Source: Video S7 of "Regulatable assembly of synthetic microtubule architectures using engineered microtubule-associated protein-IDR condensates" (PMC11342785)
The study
The authors build synthetic proteins from a microtubule-binding protein, TPPP, and condensate-forming disordered sequences, and test in vitro and in living cells how they affect microtubules.

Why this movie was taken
It tests a circuit meant to respond to PKA signalling. Living NIH3T3 mouse fibroblasts express TPPP-tagBFP-FHA1 and PKAsub-DDX4-PixD/PixE. FHA1 binds the PKA substrate (PKAsub) only when PKA has phosphorylated it; DDX4-PixD/PixE is the condensate-forming part. Red is FusionRed on the condensate-forming component (the paper calls its bodies droplets); green is SiR-tubulin, marking microtubules; TPPP itself is not shown. Single merged panel, epifluorescence. Cells received 20 µM isoprenaline, which activates PKA, for 135 min; it was then washed out and imaging continued for another 135 min. A side label marks the washout. The movie opens with a title card. The clock reads h:min:s and is 02:15:00 in the last frame, so it may restart at washout (unsure). Frame interval not stated. Scale bar 20 µm.

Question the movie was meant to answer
Do the microtubules or the red component change in amount, shape or position during isoprenaline treatment and after washout, and if so when and where?

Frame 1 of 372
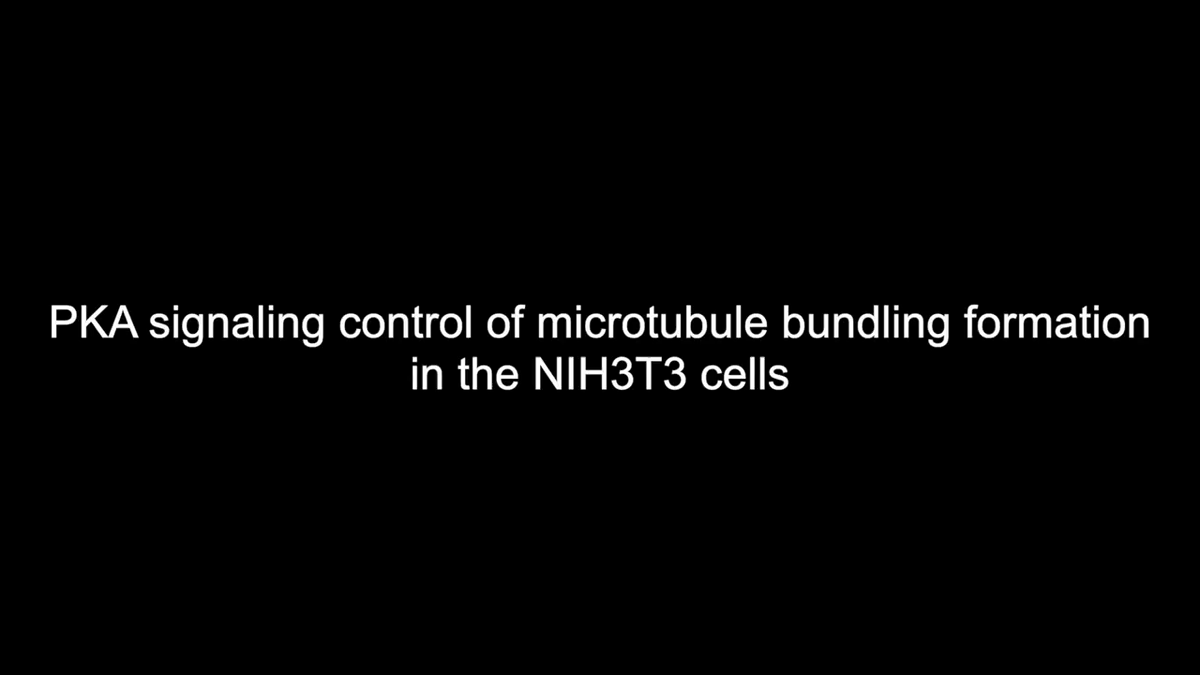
The system is a mouse fibroblast whose microtubule network has been wired to a hormone signal. In fibroblasts generally, microtubules radiate from near the nucleus, constantly grow and shrink, and serve as transport tracks; TPPP binds and bundles them. Isoprenaline is known to act through β-adrenergic receptors, Gs and adenylyl cyclase, raising cAMP and so activating PKA. Here, PKA should phosphorylate PKAsub on the DDX4-PixD/PixE component, letting FHA1 on TPPP dock onto it. The multivalent condensate component would then be recruited to TPPP-coated microtubules and could crosslink neighbouring filaments into bundles.

FusionRed will report whether that component is diffuse, in droplets or along microtubules, and SiR-tubulin will report how the filaments are arranged. TPPP is unseen, so its binding must be inferred. SiR-tubulin is also taxane-derived and can itself stabilise microtubules, so bundling will need to track the drug in time. Washout tests reversibility: cAMP should fall and phosphatases should strip PKAsub, although bundles held by many weak contacts might outlast the signal.

No cell is visible yet, only a title naming PKA control of microtubule bundling. That is the authors' claim, and the starting state of the microtubules and droplets remains unknown.

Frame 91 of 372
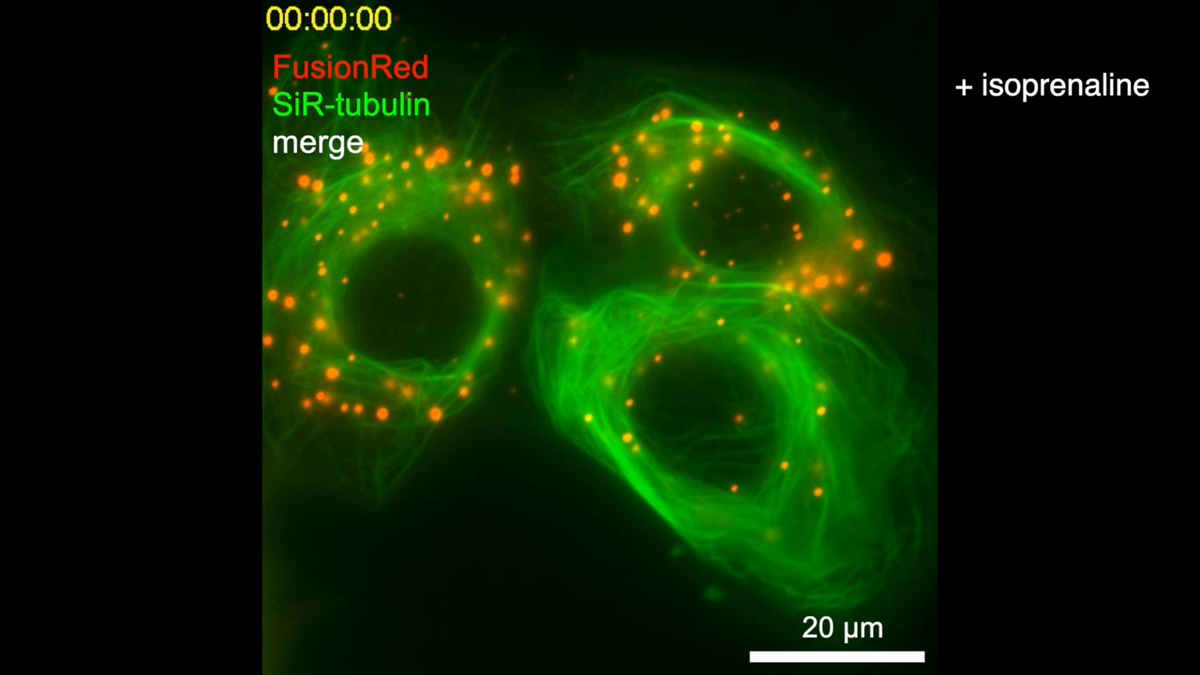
At the start of isoprenaline treatment the condensate-forming component is already condensed. In all three fibroblasts FusionRed sits in many separate round droplets, mostly 1–1.8 µm across, through the cytoplasm around the nuclei; about a dozen smaller, fainter ones lie over the upper cell's nucleus, either inside it or just above or below. Condensation therefore does not need the drug, as expected if PixD and PixE multimerise by themselves and DDX4 adds weak contacts. What PKA should add is the link to TPPP. The droplets stay compact rather than spreading along filaments, so most PKAsub is probably still unphosphorylated and unbound.

The microtubules are not a bare baseline. They curve around the nuclei, and thick bundles already run along one flank of the lower cell, the outer side of the upper cell's nucleus and, more weakly, the side of the left cell's nucleus facing its neighbours. TPPP's own bundling, SiR-tubulin stabilisation or basal PKA activity could each explain this. The lower cell has the densest microtubules but the fewest droplets, about 24 against roughly 35 and 50 in its neighbours, so droplet number does not predict bundling here. A drug effect must appear as FusionRed moving onto filaments or as new bundles.

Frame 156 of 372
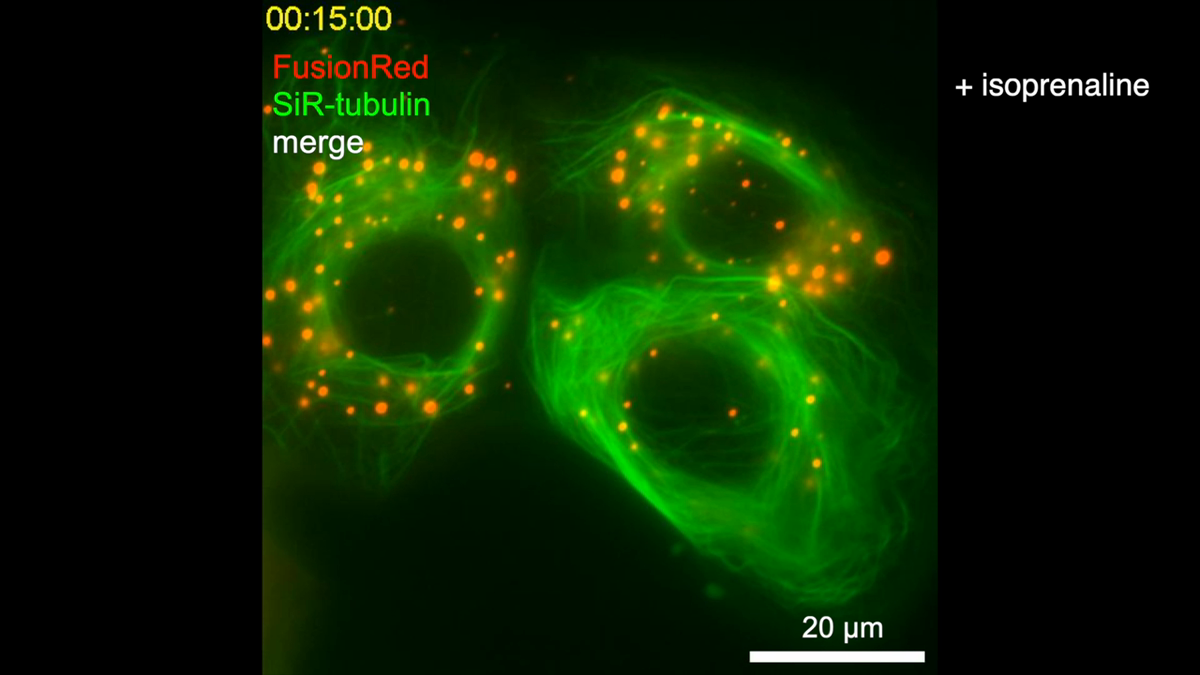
Fifteen minutes into isoprenaline, the droplets have moved but have not clearly wetted or spread along microtubules. FusionRed remains in compact round bodies. In the left cell they are rearranged, and two touching droplets at its edge give way to one larger one. That suggests liquid-like fusion, although the 15-minute gap between images prevents tracking them individually. Several droplets in the lower cell nearly keep their places, perhaps because its dense microtubules cage them; tethering through TPPP would look similar.

The microtubules keep their layout: the flank bundle in the lower cell and the one over the upper cell's nucleus persist, with no convincing new bundles. In other cells β-adrenergic cAMP and PKA responses rise within minutes, so the slow step, if the circuit is working, is probably downstream: PKA reaching PKAsub inside condensates, enough FHA1 contacts forming, or filaments being drawn together. A weak receptor response is also possible, since PKA activity is not reported here.

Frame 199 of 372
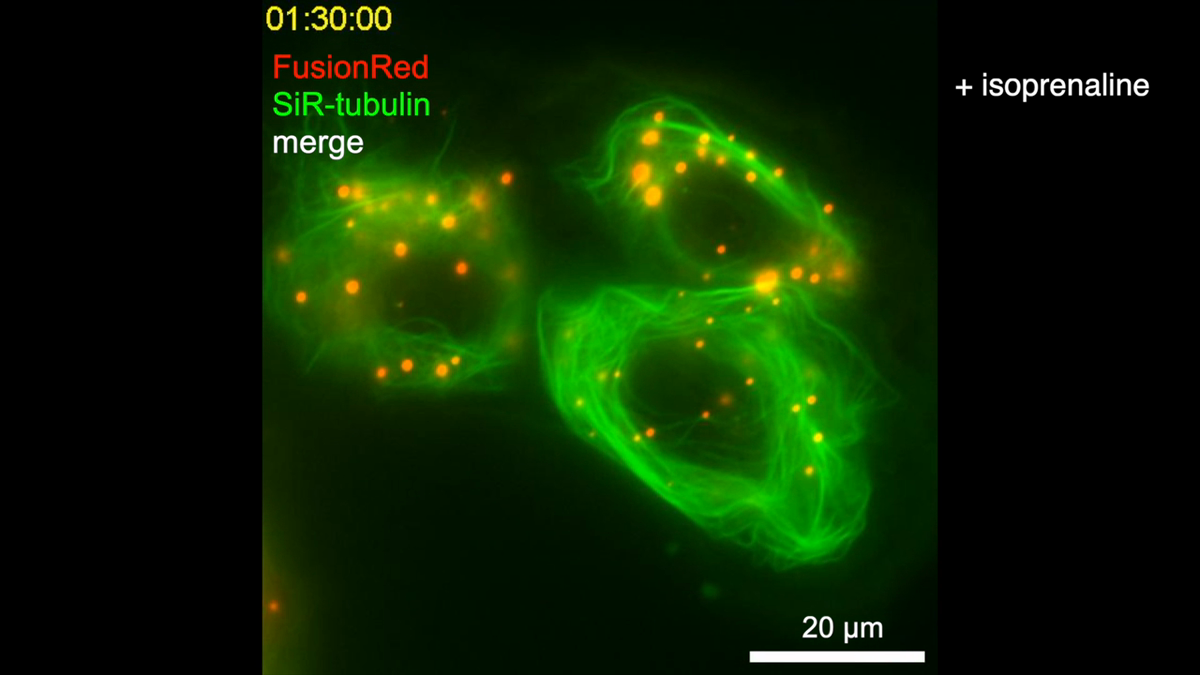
Over 75 more minutes in isoprenaline, the condensates coarsen while the cells and their microtubule arrays draw in steadily. Coarsening leads: by 60 min the upper and left cells have each lost about four in ten of their droplets, while the remaining ones are larger, including a body of roughly 3 µm beside the lower cell. Some are elongated before becoming more compact, suggesting that droplets cluster, then fuse slowly. The left cell's loss up to then is real, because its microtubules are still sharp; afterwards it rises out of focus. The small droplets over the upper nucleus also dwindle to one or two, so coarsening may not need microtubules. The lower cell keeps about 20–25 small droplets, so it is not uniform.

Several droplets line the bundle over the upper nucleus, which could reflect TPPP docking or simple trapping, but FusionRed still does not coat filaments continuously.

The lower cell's far end retracts by about 4 µm between 15 and 90 min, without a sudden onset, and its outer microtubules pull inward into wavy, thicker-looking strands; the outer strands of the upper cell fold into curves. The upper bundle brightens slightly but stays about 3 µm wide. This could fit PKA-driven crosslinking. However, the cells themselves are shrinking, so contraction or light stress could crowd both filaments and droplets.

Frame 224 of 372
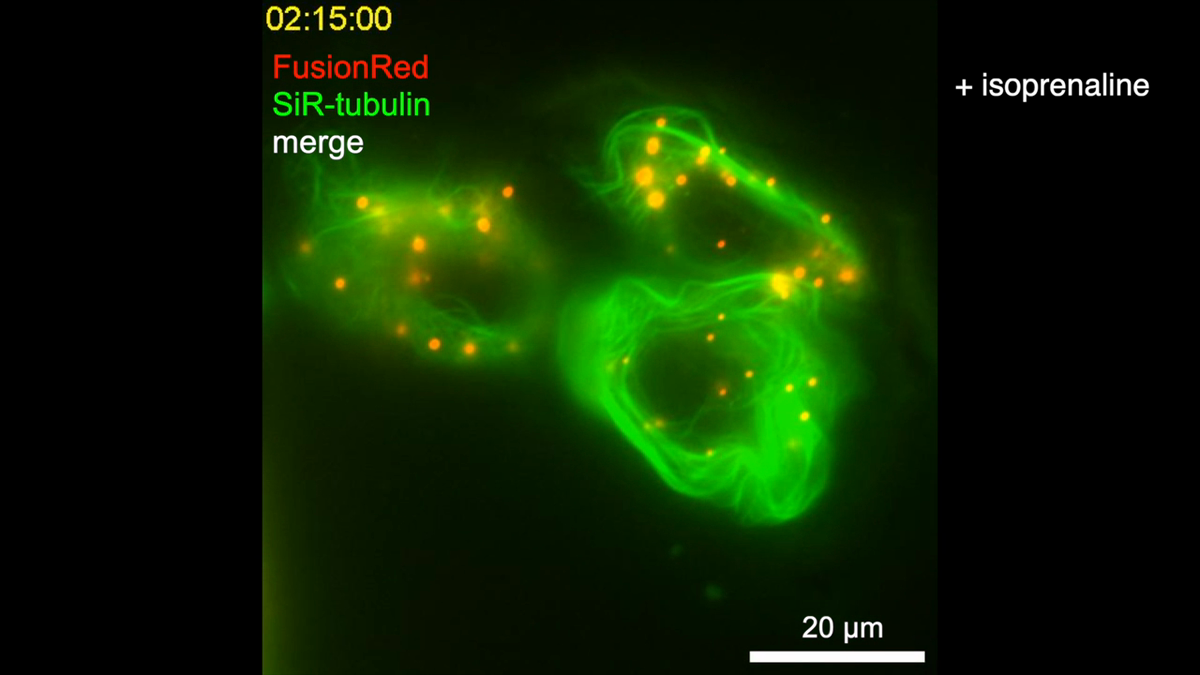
At the end of the isoprenaline period, the lower cell's microtubule array is collapsing around its nucleus, with its earlier slow retraction accelerating to more than 2 µm in the last 15 min. Its far end draws in by roughly 5 µm after 90 min, the outer filaments on one flank disappear into the array, and the remaining strands are thicker and wavy. Buckling like this suggests that stable, possibly crosslinked filaments are being compressed by a shrinking cell. The array's total SiR-tubulin signal hardly changes while its area falls by about a sixth, so the same tubulin is being packed more tightly rather than gained. The opposite flank blurs and bulges, so the cell is probably rounding up. PKA-driven bundling could contribute, but so could loosened adhesion, which raised cAMP can cause in other cells (PMC3898478), or light stress.

The condensates do not follow this change: the lower cell's droplets stay small and round, and fewer can be resolved, about 12 instead of 20, as the array thickens around them. In the upper cell, bundle and droplets largely keep their arrangement, so coarsening has slowed. The large FusionRed body between the cells gains lobes without rounding up, suggesting slow or stalled fusion. No filament becomes coated with FusionRed, so droplet-driven crosslinking remains unproven.

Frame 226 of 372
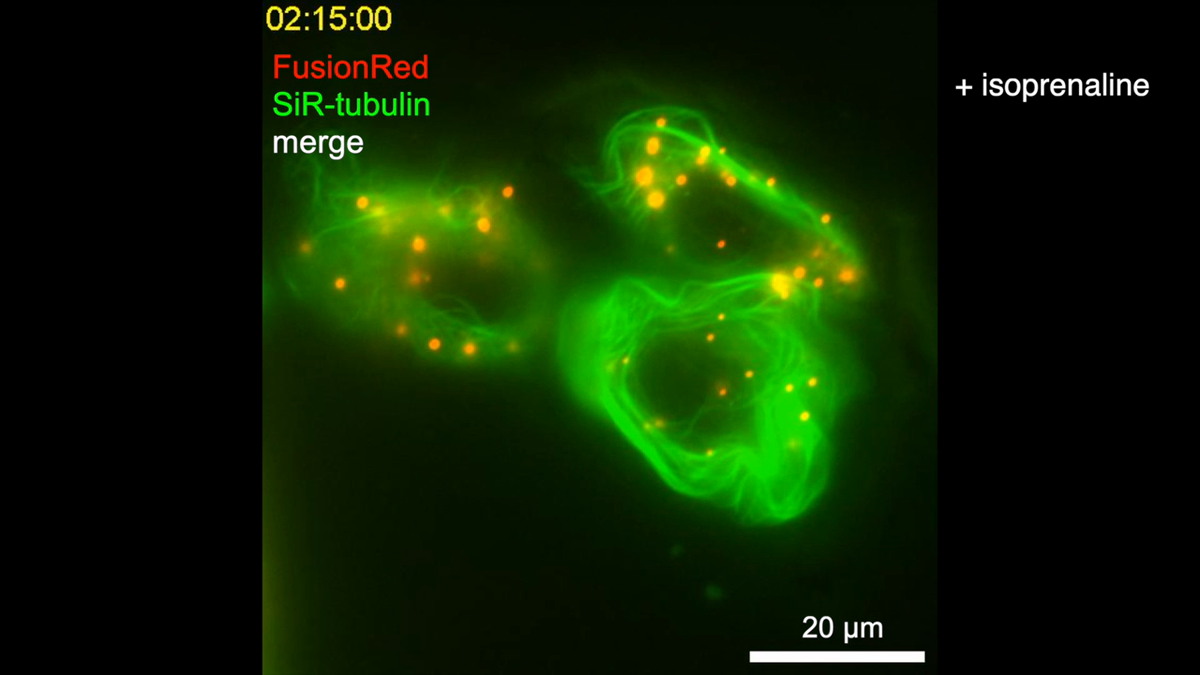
The fibroblasts show no new biology here: the clock stays at 02:15:00 and every microtubule bundle and FusionRed droplet is unchanged, so this is the same time point held on screen. The stillness therefore says nothing about whether the bundles or condensates have become stable.

It does fix the state from which washout will begin. The lower cell has a compact, buckled microtubule array with small round droplets, and the upper cell has a bundle beside its nucleus lined by larger droplets. FusionRed is still in discrete bodies rather than coating filaments. If phosphorylated PKAsub is holding filaments together through FHA1, falling PKA activity should let bundles loosen and droplets detach. If cell shrinkage or SiR-tubulin stabilisation is responsible, the compact arrays will probably persist or tighten further.

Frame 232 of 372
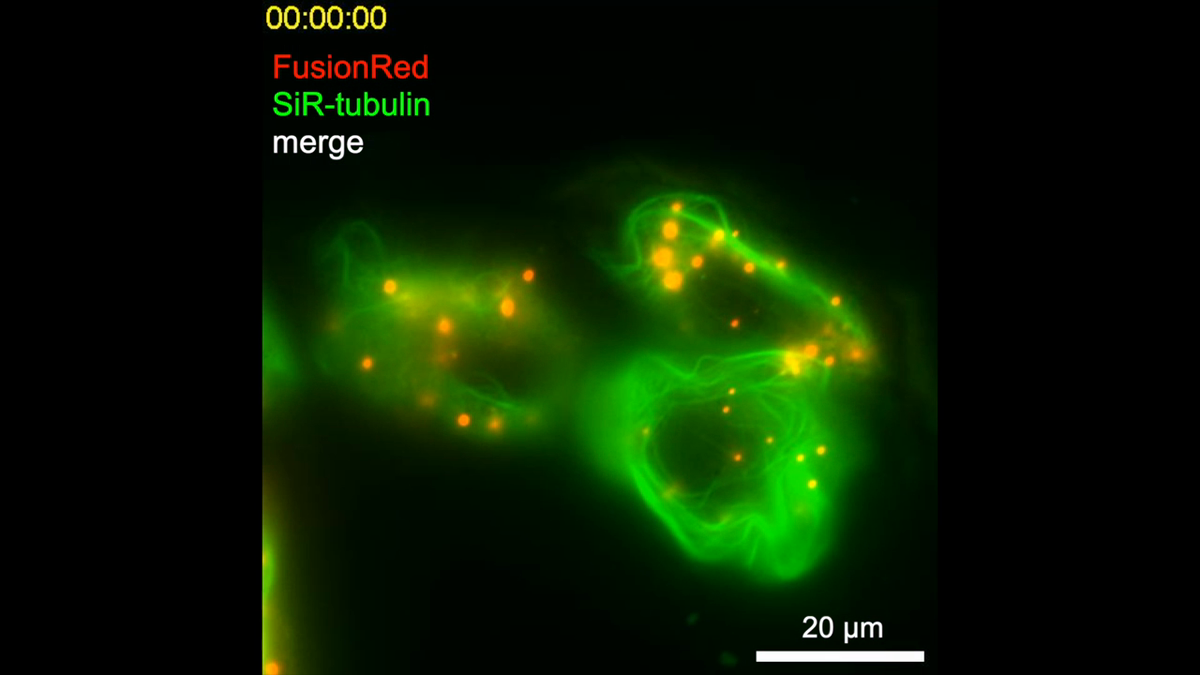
The circuit enters its washout test with its structures almost intact: the isoprenaline label is gone and the clock reads zero, so the second series has started. The same three fibroblasts keep nearly the same arrangement of droplets, so the unrecorded gap was probably short. In the upper cell the large FusionRed droplets still cluster at one end of the nucleus and smaller ones line its bundle; in the lower cell the buckled microtubule array remains compact. Most of its apparent shrinkage is the changed magnification, but its far end may also have drawn in by about another 1 µm, so the contraction has probably not stopped.

The lower cell's flanks look more blurred and a few droplets beside its nucleus fade, which could be more rounding or a focus shift after the medium change, so neither shows microtubules unbundling or droplets dissolving. This frame is the baseline. If PKA activity is falling, dephosphorylation of PKAsub and release of FHA1 have not visibly altered the network, which says nothing yet about reversibility.

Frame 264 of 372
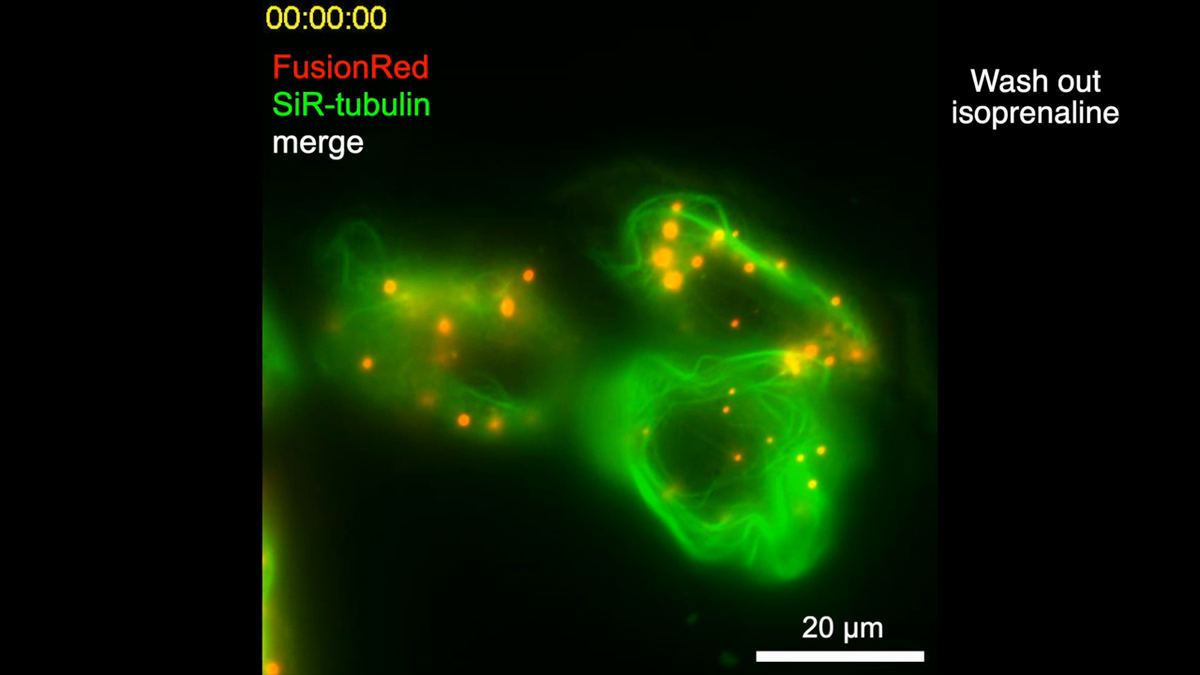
The fibroblasts have not changed: the clock is still at 00:00:00, and every FusionRed droplet and microtubule strand is where it was, so this is one image held on screen. The washout label now confirms that the clock restarts at washout, making this the zero point for the recovery test. The stillness therefore says nothing about whether the bundles are stable.

Washing out the agonist stops only the first step. In other cells, cAMP is usually broken down by phosphodiesterases within minutes, but here phosphatases must also reach PKAsub inside dense droplets and FHA1 must let go, so any reversal could lag. The upper cell, with its larger droplets lining a bundle, is the better place to look for droplets leaving filaments. The lower cell's buckled array would be harder to read, because respreading of a rounded cell could loosen it without any change in crosslinking.

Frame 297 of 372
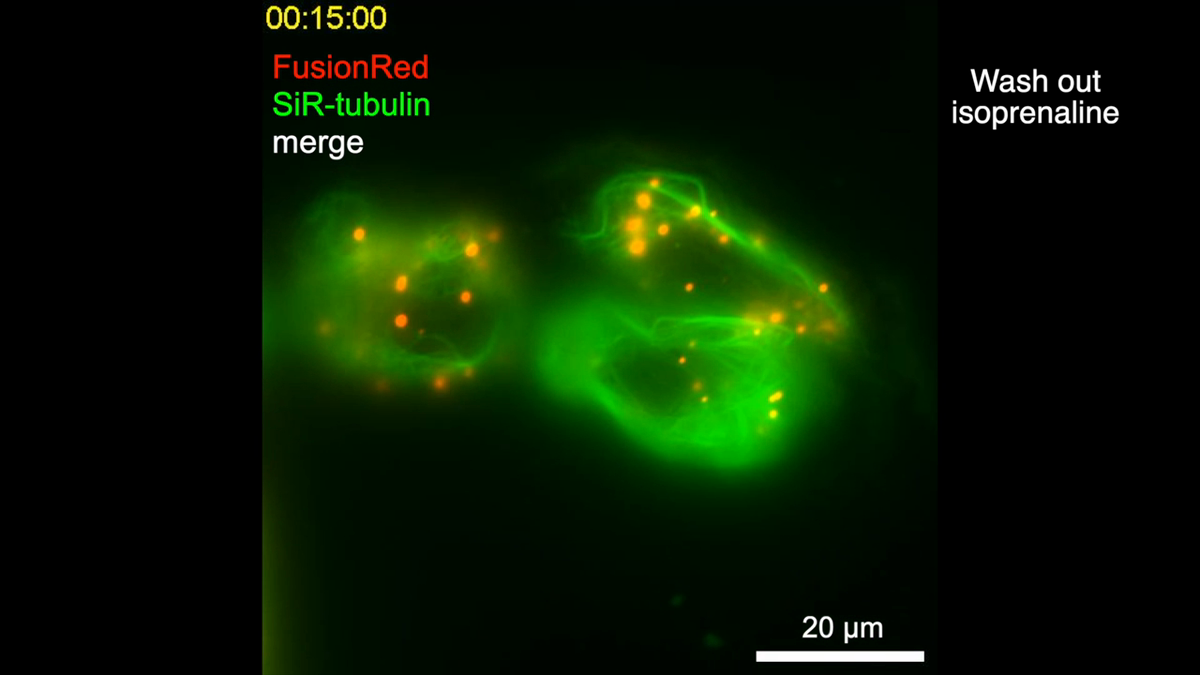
Fifteen minutes after washout the lower cell is still contracting, which is not the loosening expected if falling PKA activity were releasing its microtubules. Its array shortens by about 7 µm along one axis, from the far end toward the upper cell, well beyond the drift of the field. The buckled strands there merge into a blurred mass, so the cell is probably rounding up out of focus; the loss of visible strands is not evidence of unbundling. Continued collapse without agonist favours contraction, lost adhesion or light stress, although residual cAMP signalling remains possible.

The upper cell's bundle persists, with FusionRed droplets still along it, so any PKAsub–FHA1 links have not visibly come apart. Two small droplets in the lower cell now touch, probably crowded together by shrinkage. The large lobed FusionRed body between the cells is much reduced, leaving smaller droplets and haze. It may have broken up or dissolved, but with focus changing nearby and most other droplets persisting, that is weak evidence of reversal.

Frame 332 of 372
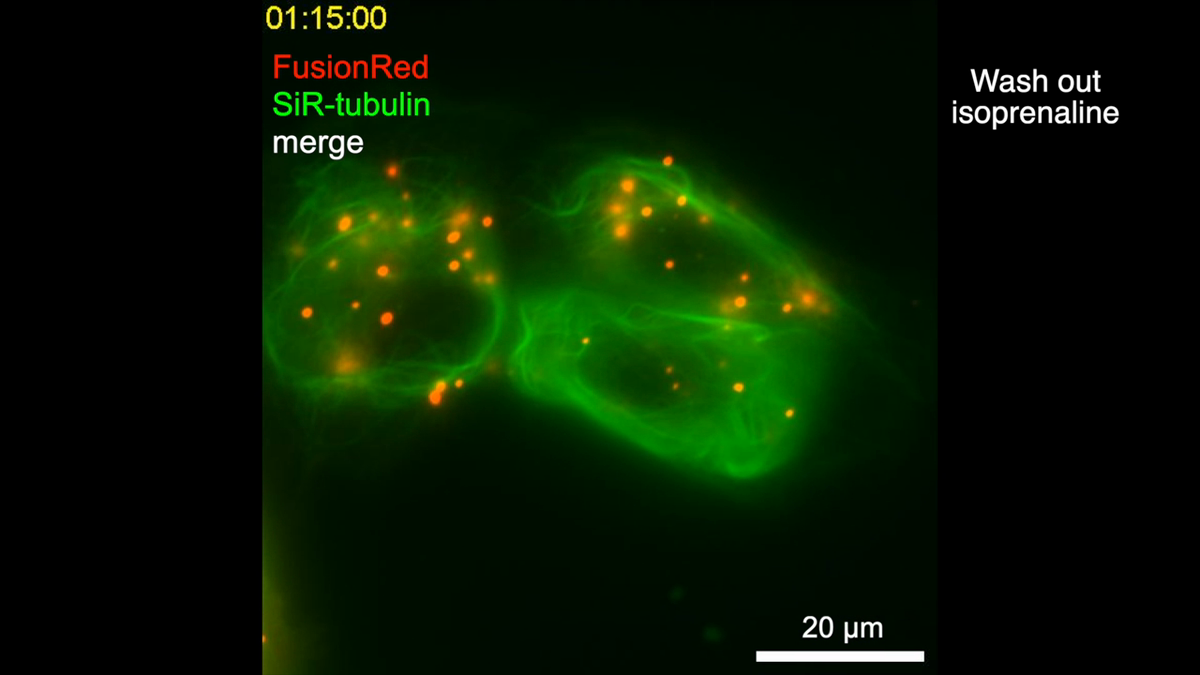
After washout, the cells stop contracting and begin to spread again, and their microtubule arrays open with them. Between 15 and 45 min, the left cell widens and strands reappear around its nucleus. The lower cell's blurred flank resolves into curved filaments, so those filaments had been hidden by rounding, not lost. Its array is at its smallest at about 30 min; from then to 75 min its lower edge advances by only about 2 µm, after allowing for drift.

The upper cell's bundle loosens first, between 15 and 45 min: it fades against its surroundings and broadens from about 3 to more than 4 µm as it splits into finer strands, then sharpens a little by 75 min without returning to its earlier width. This is the best sign of loosening so far. Falling PKA activity could be releasing crosslinks, but respreading or a focus change could also separate or blur filaments. The lower array loses about a quarter of its SiR-tubulin signal between 15 and 75 min, but debris outside the cells dims nearly as much, so bleaching or loss of the probe after the medium change explains most of that.

FusionRed droplets persist. The lower cell's touching pair shortens to one oval body by 30–45 min and is round by 60 min, so fusion takes tens of minutes, while a neighbour moves away. The apparent gain of droplets in the left cell is largely refocusing.

